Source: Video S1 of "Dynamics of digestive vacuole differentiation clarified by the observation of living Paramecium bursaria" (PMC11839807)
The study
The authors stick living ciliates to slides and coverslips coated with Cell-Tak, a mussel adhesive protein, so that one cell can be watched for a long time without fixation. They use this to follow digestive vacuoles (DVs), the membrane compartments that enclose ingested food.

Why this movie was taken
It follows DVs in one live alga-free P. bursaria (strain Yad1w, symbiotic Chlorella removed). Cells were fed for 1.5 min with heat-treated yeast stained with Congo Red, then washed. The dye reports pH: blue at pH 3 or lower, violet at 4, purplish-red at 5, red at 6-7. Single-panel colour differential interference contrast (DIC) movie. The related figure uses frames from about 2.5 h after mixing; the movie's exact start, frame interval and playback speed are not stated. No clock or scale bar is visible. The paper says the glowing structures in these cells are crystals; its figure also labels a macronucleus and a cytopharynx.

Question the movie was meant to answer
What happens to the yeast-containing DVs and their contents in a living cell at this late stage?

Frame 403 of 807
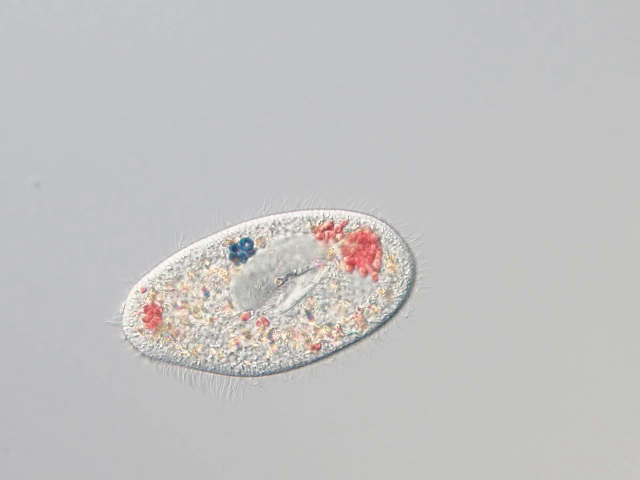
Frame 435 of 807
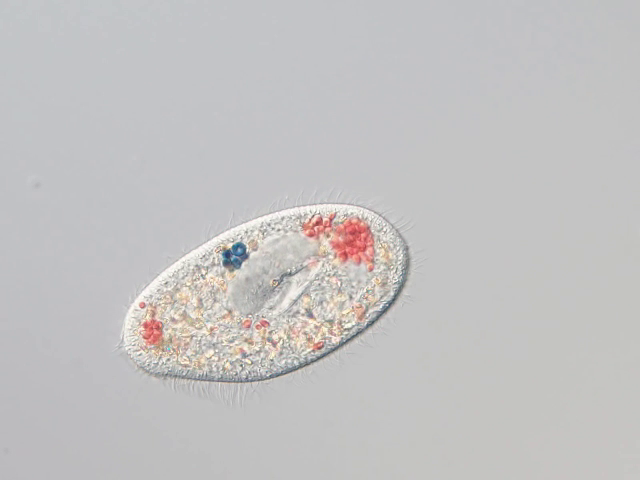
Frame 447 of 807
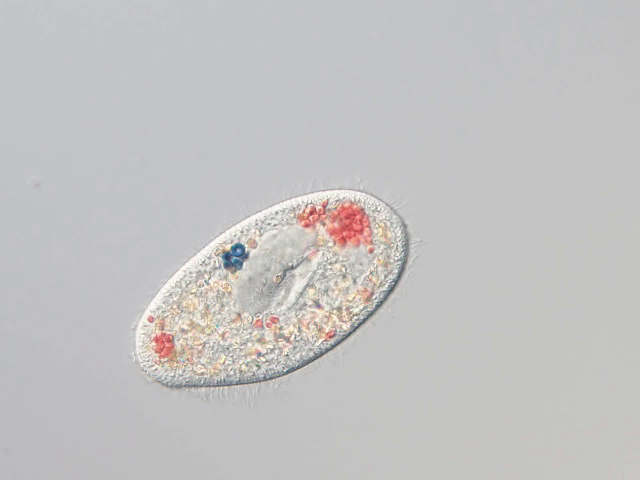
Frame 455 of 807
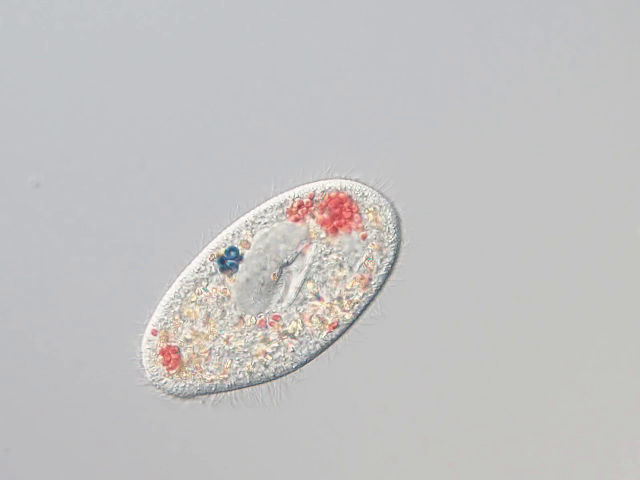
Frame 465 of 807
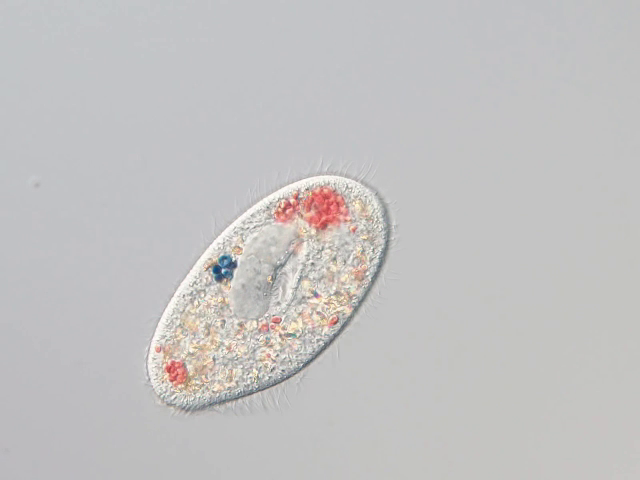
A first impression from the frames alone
One yeast leaves the large DV and is carried off alone. The frames show a yeast protruding from the large DV at 403-415, hanging on by a narrow contact at 435-447, separate by 455, and well away in granular cytoplasm by 605. The DV's other yeast stay bunched. From other work, algae bud singly from DVs in P. bursaria; here the cargo is heat-treated yeast, so budding, if that is what this is, would not need living algae. My inference is that local flow pulling the yeast and the DV in different directions may help. The membrane is invisible, so movement inside one large DV remains possible early on.

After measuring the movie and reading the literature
One yeast buds from a food vacuole
In one living Paramecium bursaria, a single dyed, heat-treated yeast cell separates from a packed food vacuole and drifts away alone, which is real but is the very event the authors published this movie to show.

Paramecium bursaria packs swallowed particles into digestive vacuoles and is known for letting algae leave them one at a time. The first reader saw a dyed, heat-treated yeast do the same and asked whether budding needs living algae.

No membrane label, focal series, inhibitor or bead control exists in these movies, so budding of the membrane itself cannot be tested here. The separation can, and it is real: one yeast, from one vacuole, in one cell. The vacuole's lower edge is lobed at frames 321-361, and one yeast stands out on a neck by 371-387. It hangs by a thin contact at 431-447 and is apart by 451-455. In the cell's own axes, the red bridge was 77-92% of the yeast's own signal up to 439. It fell to 37% at 455 and to nothing by 487, and did not return by 727. Later the yeast blurs and cannot be followed surely.

Budding, then transport by streaming, is about 88% likely. The main rival is that the yeast stayed inside one swollen vacuole. By 605 it lies beyond the clear area, among crystals, which makes that unlikely but does not exclude it.

The reader suspected that flow helps. I fitted each frame pair to the cell cortex. Before the break, the bunch moved one way at 0.024-0.039 pixels per frame, and cytoplasm below the yeast moved the other way at 0.018-0.036. So divergence is seen in this event, which corrects my earlier statement that it was not shown. Against it, held-out cortex error reached 0.018, cytoplasm beside the yeast was nearly still at 405-439, and the method read the freed yeast at roughly half its tracked speed. The neck also broke during the cell's fastest turn, and it appeared as that turn began. Whether any of this caused the break is untested.

The other movie shows no single release: one vacuole tears into two groups of yeast near the cytopharynx.

The paper already reports this event. Figure 5 is cropped from this movie, marks this yeast and gives 8 seconds for release. The movie legend describes budding and then streaming, and the discussion concludes that late-vacuole contents bud singly even when they are not symbiotic algae. Figures 4 and 7 concern colour and size. A later review, opened at the relevant passages, says yeast and spheres of at least 3 micrometres bud singly and cites this recording. The observation is sound and is the paper's own headline; nothing biological is left as new.

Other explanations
1. The yeast stays inside one swollen DV that includes the clear area (about 8%). For: the clear area adjoins the DV, the membrane is invisible, and the paper says the DV swelled. Against: by 605 the yeast lies beyond the clear area among crystals, at least 29.5 px from the bunch. Not excluded without a membrane label.
2. A separate yeast merely overlapping the DV (about 3%). Against: it is the end of a continuous neck from 371-387 and stays in contact as the cell turns.
3. A false gap from focus or rotation (about 1%). Against: the gap opens in cell axes before the focus shift.
4. Mechanical tearing by diverging flow or body rotation rather than regulated scission. This concerns mechanism, not whether it separated. For: bunch and cytoplasm diverge before the break, and the fastest turn falls at the break. Against: cytoplasm motion is not consistent on every side of the yeast. My earlier statement that the finger formed before the turn is withdrawn: the edge was lobed before it, but the neck appears as the turn begins.

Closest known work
Nearest: PMC11839807 (the source, opened), the same event, cell and reading. What differs is only the gap and motion measurements, and the question whether diverging flow helps; the paper invokes streaming as a trigger for the Movie S2 split, not for this one.
PMC11678095 (2024 review, opened at passages): S. cerevisiae and latex spheres of 3 micrometres or more bud singly, citing Kodama and Fujishima 2012 (Protist, not opened); Dynasore inhibits budding; it cites this recording.
PMC13515405 (opened at passages): Congo Red yeast as a pH assay and algal escape from DVs; no single-yeast release in the passages read.
Kodama and Sumita, on single budding of algae, was seen only as a citation.
Nothing biological is left as new.

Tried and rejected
The first rotation into cell axes had the wrong sign and was redone. Colour thresholding in camera axes lost or merged the yeast in some frames. The bunch centroid jumps when its mask merges with the neighbouring DV (areas near 1550 against 2050), so it is not used for speed. Raw flow was too near alignment error and was replaced by a fit to the cortex with a held-out check. Frame rate is not known, so no physical speeds are given. Other DVs in this cell were not tracked systematically for further releases. Four literature searches found no independent live recording; the 2012 paper was not among the results.

